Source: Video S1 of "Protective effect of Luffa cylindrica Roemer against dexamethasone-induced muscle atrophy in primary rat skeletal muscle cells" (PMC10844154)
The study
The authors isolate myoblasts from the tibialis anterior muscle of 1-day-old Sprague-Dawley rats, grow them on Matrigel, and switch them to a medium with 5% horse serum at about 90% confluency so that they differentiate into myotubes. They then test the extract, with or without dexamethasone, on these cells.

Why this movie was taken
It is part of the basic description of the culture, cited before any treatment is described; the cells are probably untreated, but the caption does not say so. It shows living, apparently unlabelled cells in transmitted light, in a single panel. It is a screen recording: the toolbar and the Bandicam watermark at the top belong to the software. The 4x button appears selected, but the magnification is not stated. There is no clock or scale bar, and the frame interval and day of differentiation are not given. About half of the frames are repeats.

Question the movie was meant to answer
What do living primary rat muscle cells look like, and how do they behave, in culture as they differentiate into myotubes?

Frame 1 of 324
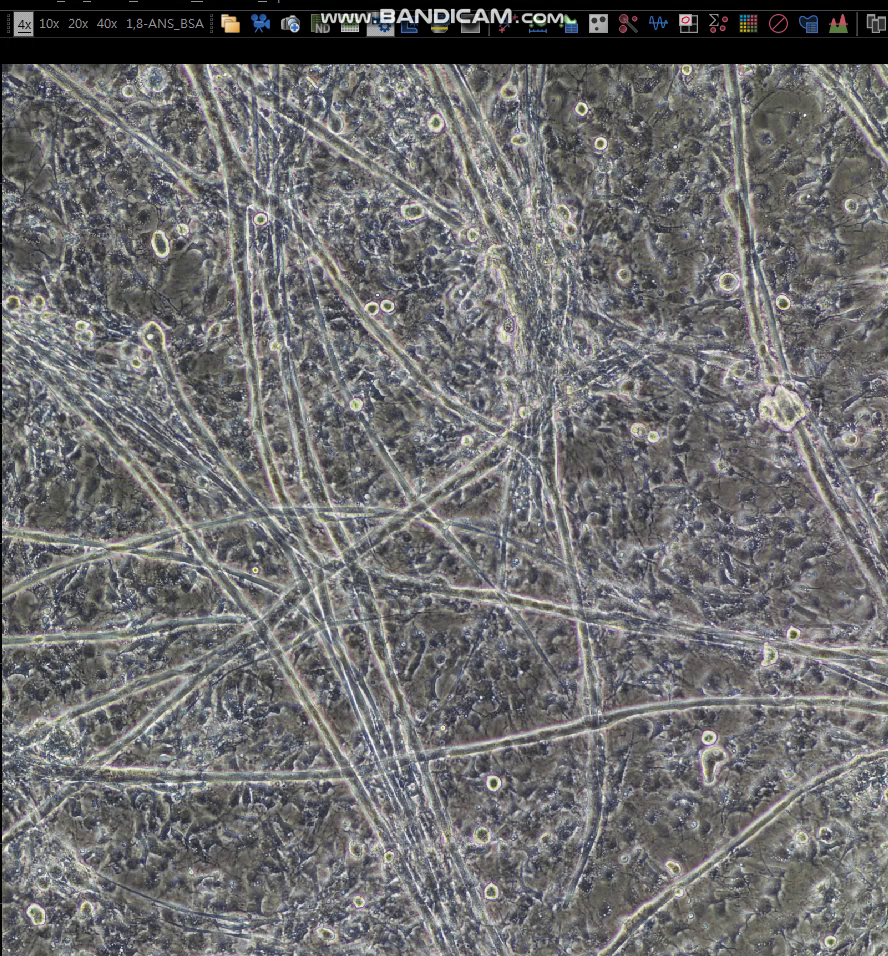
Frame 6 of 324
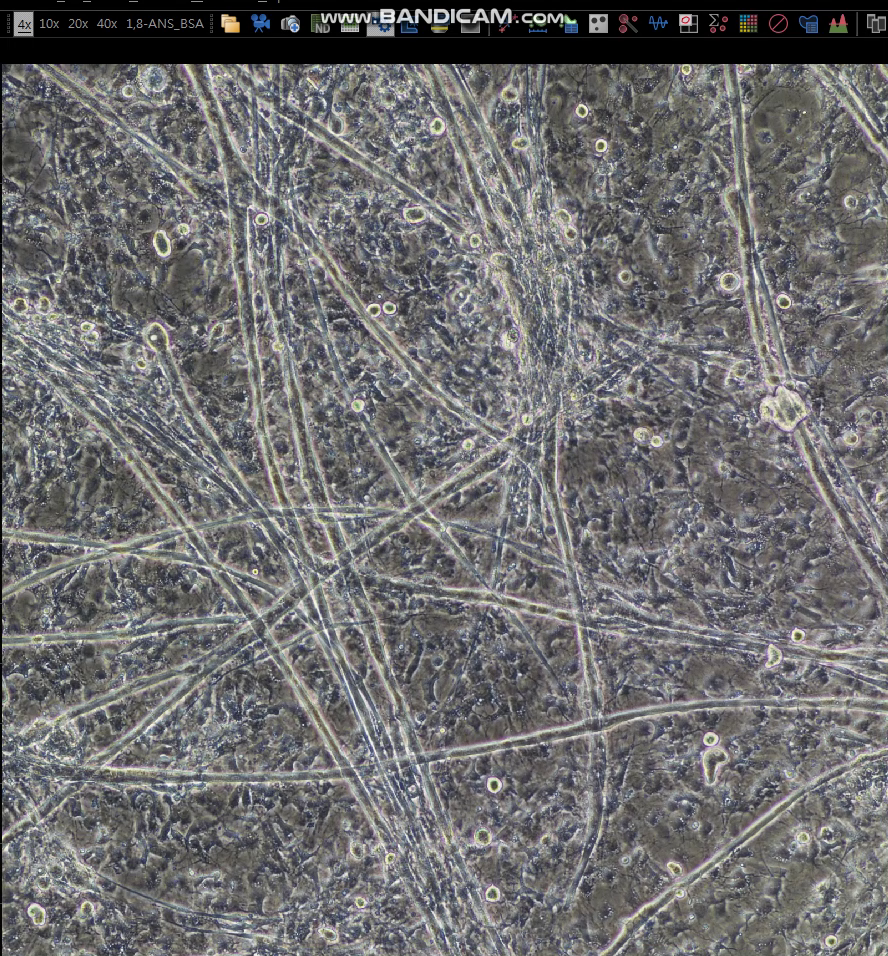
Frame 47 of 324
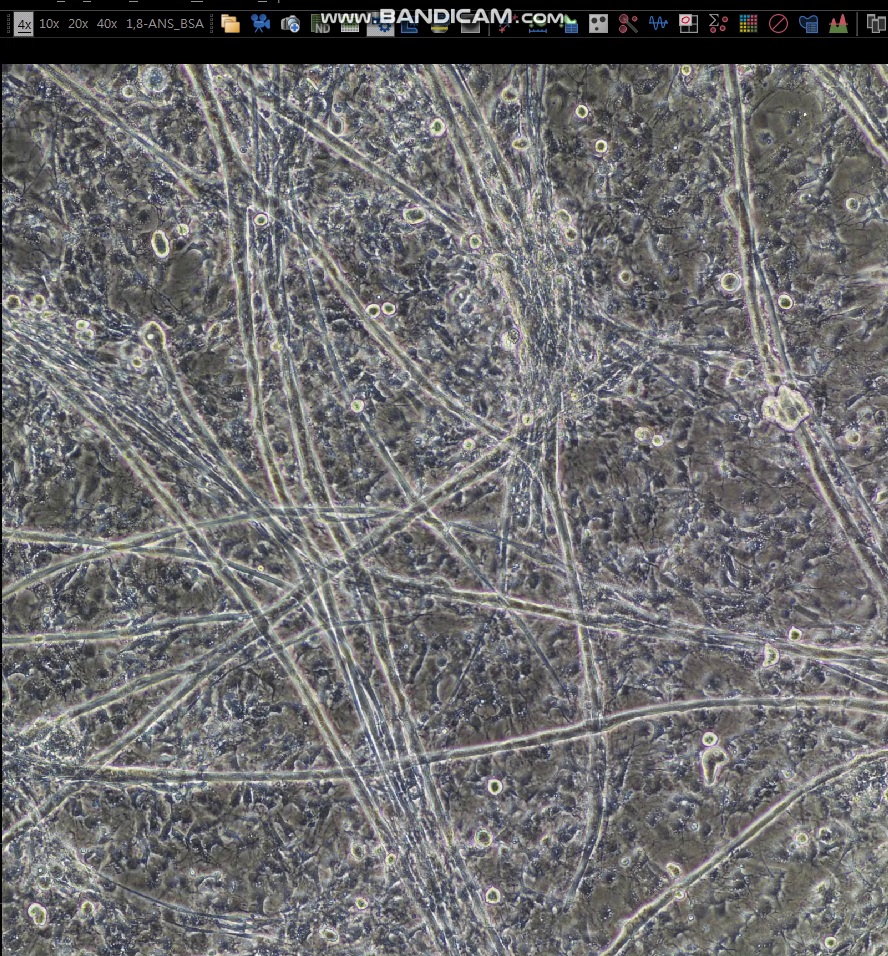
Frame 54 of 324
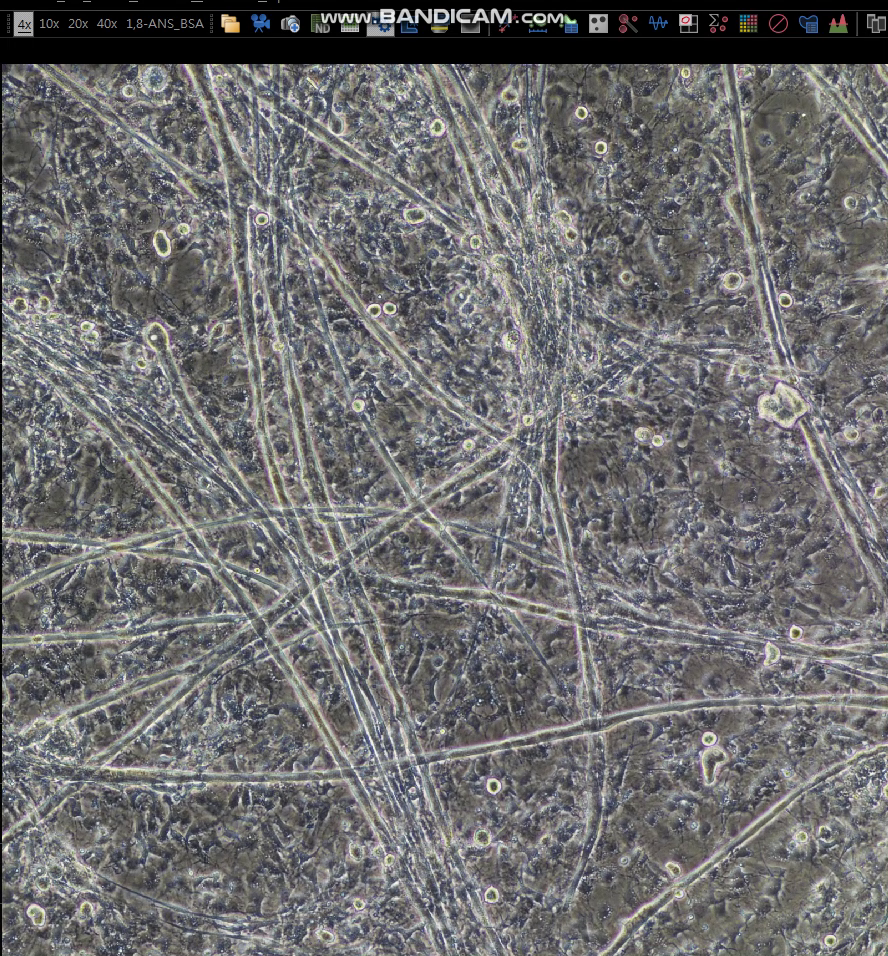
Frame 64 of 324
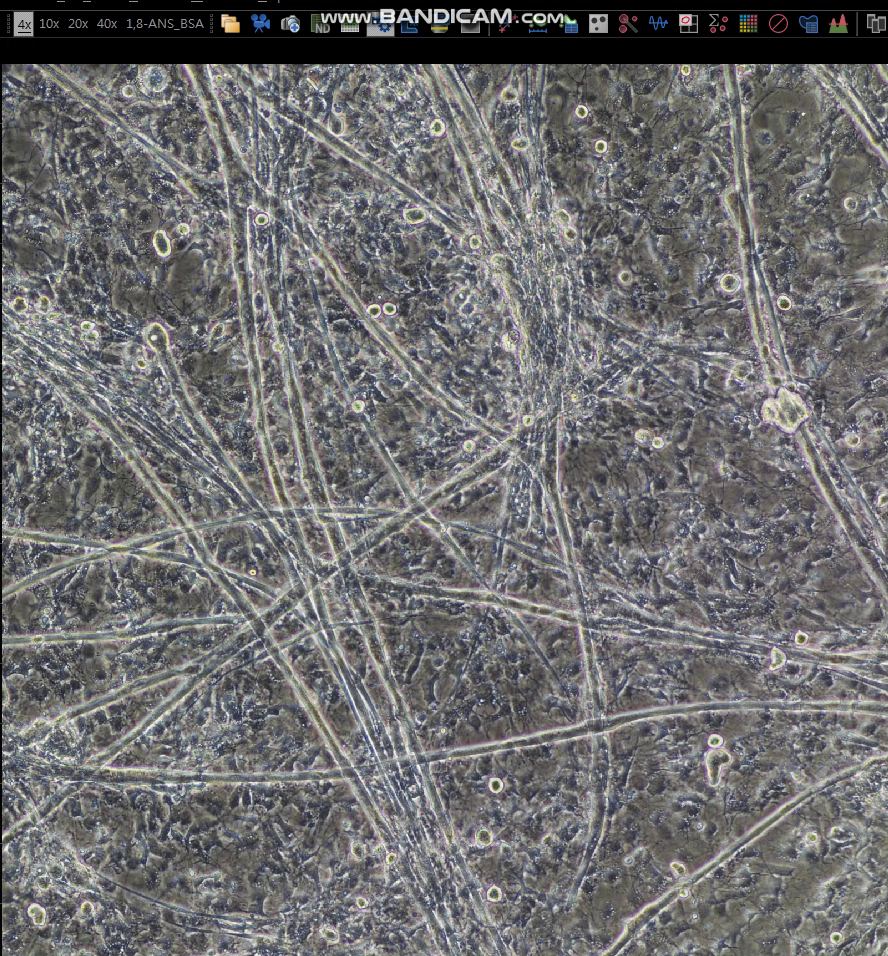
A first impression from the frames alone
The fan tends to pull soon after the upper bundle, which argues against fully separate pacing. The recorded event times show an order the running notes missed. Upper-bundle twitches near frames 38, 78, 131, 169, 192 and 267 are each joined or followed by an outward fan pull near 47, 90, 133, 178, 192 and 275, a lag of 0 to about 12 frames. Six of seven fan pulls fit; only the pull near 216 does not. The bundle twitches near 236 and 296 have no fan pull after them. The movie also opens with both groups relaxing together. The 12-frame windows after the eight bundle twitches cover about a third of the movie, so about two of seven matches would be expected by chance. I chose the window after seeing the data. If the order is real, the link is loose and variable in delay: the bundle might stretch or depolarize the fan tubes, both might be connected outside the field, or both might follow a shared slow rhythm. Coordinated firing of newborn rat myotubes is already reported (PMC5095645), so the variable, one-way order would be the new part.

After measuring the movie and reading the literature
Twitch order of two myotube groups: suggestive, unproven
In one short movie of beating rat muscle fibres, six of seven twitches of one fibre group come at or soon after a twitch of another group, but with so few twitches and an uneven recording clock this could still be chance.

The test that counts most against the finding comes first. When every ordered pair of moving units is searched, the bundle-to-fan order is not significant: family-wise p is 0.068-0.089 for five units in file frames, 0.285 for seven, and 0.46-0.70 when only distinct frames are counted. The cause was not testable at all, and there is no second movie.

The source paper says only that newborn rat muscle fibres beat spontaneously; none of its five figures shows beating.

The twitches themselves are real. After duplicates are removed, 163 of 324 frames are distinct. Local tracking separates units that pull in their own reproducible directions. An automatic threshold gives bundle onsets at 38, 78, 131, 169, 192, 236, 267 and 296, and fan onsets at 47, 90, 133, 178, 192, 216 and 275, essentially the first reader's list. Six of 7 fan pulls fall 0-12 frames after a bundle onset. The pull at 216 does not, and 2 of 8 bundle twitches have no follower.

Taken alone, this pair beats chance: 2.25 matches are expected, and window-corrected p runs from about 0.004 to 0.037 across nulls and clocks. Removing single fan pulls raises it to as much as 0.058. The reverse order shows no excess. A post hoc feature is tighter: 5 of 7 fan pulls start 0-3 file frames after the bundle relaxes (p = 0.0026).

Several units share early intervals of roughly 33-53 frames, so unlinked oscillators can hold a phase for a few beats; four of the six matches come from that stretch. The clock is also unreliable: the recording freezes for up to ten frames, including just before the onsets at 131 and 178, and bundle relaxation time varies about five-fold in file frames but little in distinct frames. The variable delay, offered as the novel part, is therefore partly a recording effect.

On mechanism, in-field stretch looks unlikely: the fan tiles shift at most about 0.4 pixels at bundle peaks, against about 3-7 in the fan's own pulls. Directly conducted spikes fit poorly, since published delays are milliseconds (PMC5095645; PMC6190753). Those papers already report loosely shared firing and partial participation.

Verdict: events and order in 6 of 7 are seen; a link is untested. Whether this argues against separate pacing cannot be decided from seven fan pulls in one movie.

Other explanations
(1) Electrical coupling, incomplete fusion, or a shared region outside the field, about 22%. FOR: reported in neuron-free rat myotube cultures (PMC5095645) and as culture-wide propagation (PMC6190753). AGAINST: those delays are milliseconds; in 5 of 7 fan pulls here the bundle has already relaxed, so a slow step would be needed (inference). Untested: no electrical or calcium signal.

(2) Mechanical action of the bundle on the fan, about 5%. AGAINST stretch: mean fan-tile displacement at seven bundle peaks is at most about 0.4 px (noise 0.1-0.2 px), against about 3-7 px in the fan's own pulls. FOR release: onset near bundle relaxation (5 of 7, a check, post hoc). Stretch or release at a fan end outside the field is not excluded.

(3) Shared slow drive (medium, temperature, diffusible factor), about 10%. FOR: similar early periods in several units. AGAINST: later rates diverge; right_low shortens to 15-24 and then 6-17 frames, though clock distortion contributes.

(4) Recording artefact making the twitches themselves, under 2% (outside the split above): local, reproducible, differently directed vector fields exclude drift or whole-frame jumps. The recording does corrupt the lags: it freezes at 120-130 and 171-178, just before key onsets, and bundle relaxation half-time is 1.1-5.8 file frames but 2-3 unique frames, so neither count is true time.

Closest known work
PMC6190753 (opened, passages read; found): high-density electrode recordings of primary skeletal muscle cells. Early somewhat random firing becomes synchronised in all 9 cultures; waves travel in opposite directions and not every electrode takes part in each spike. Same: loose, partly shared firing with variable order. Different: electrical, millisecond delays, large sample.

PMC5095645 (opened, passages read): rat myotubes on electrodes, concomitant bursts, propagation at 150-200 cm/s, subthreshold potentials attributed to partly fused, electrically coupled neighbours. It also cites planar-array work concluding that myotubes become independent. Same: coordinated spontaneous activity without nerves. Different: no contraction-scale one-way lag.

PMC9541716 (search abstract only): mechano-electrical interplay in cardiomyocyte beating; a parallel for the mechanical idea only.

Left as new: only the possible one-way, contraction-length delay between these two groups, unproven.

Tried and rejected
Whole-frame jumps, drift and mis-tracking as the cause: rejected by local vector maps. Frame 275 as passive drag from the crossing tubes: not supported, because the fan template matches (0.97) and a similar crossing pull at 247 leaves the fan at 0.08 amplitude. Passive pull: fan moves at most about 0.4 px at bundle peaks; bundle residual at four fan peaks is at most about 1.3 px. The roughly 1 px fan shift in subtracted traces comes from global-median subtraction. Reverse order: no excess. Other pairs: fan->crossL has the smallest pairwise p in a check (0.0033), slightly smaller than bundle->fan (0.0053); these tubes are adjacent and overlapping, so mechanical drag is probable, and it shows the test can find an association. Significance across all pairs: tested in both clocks and not reached. Fan onset against bundle relaxation: tested, 5 of 7, p = 0.0026, post hoc.

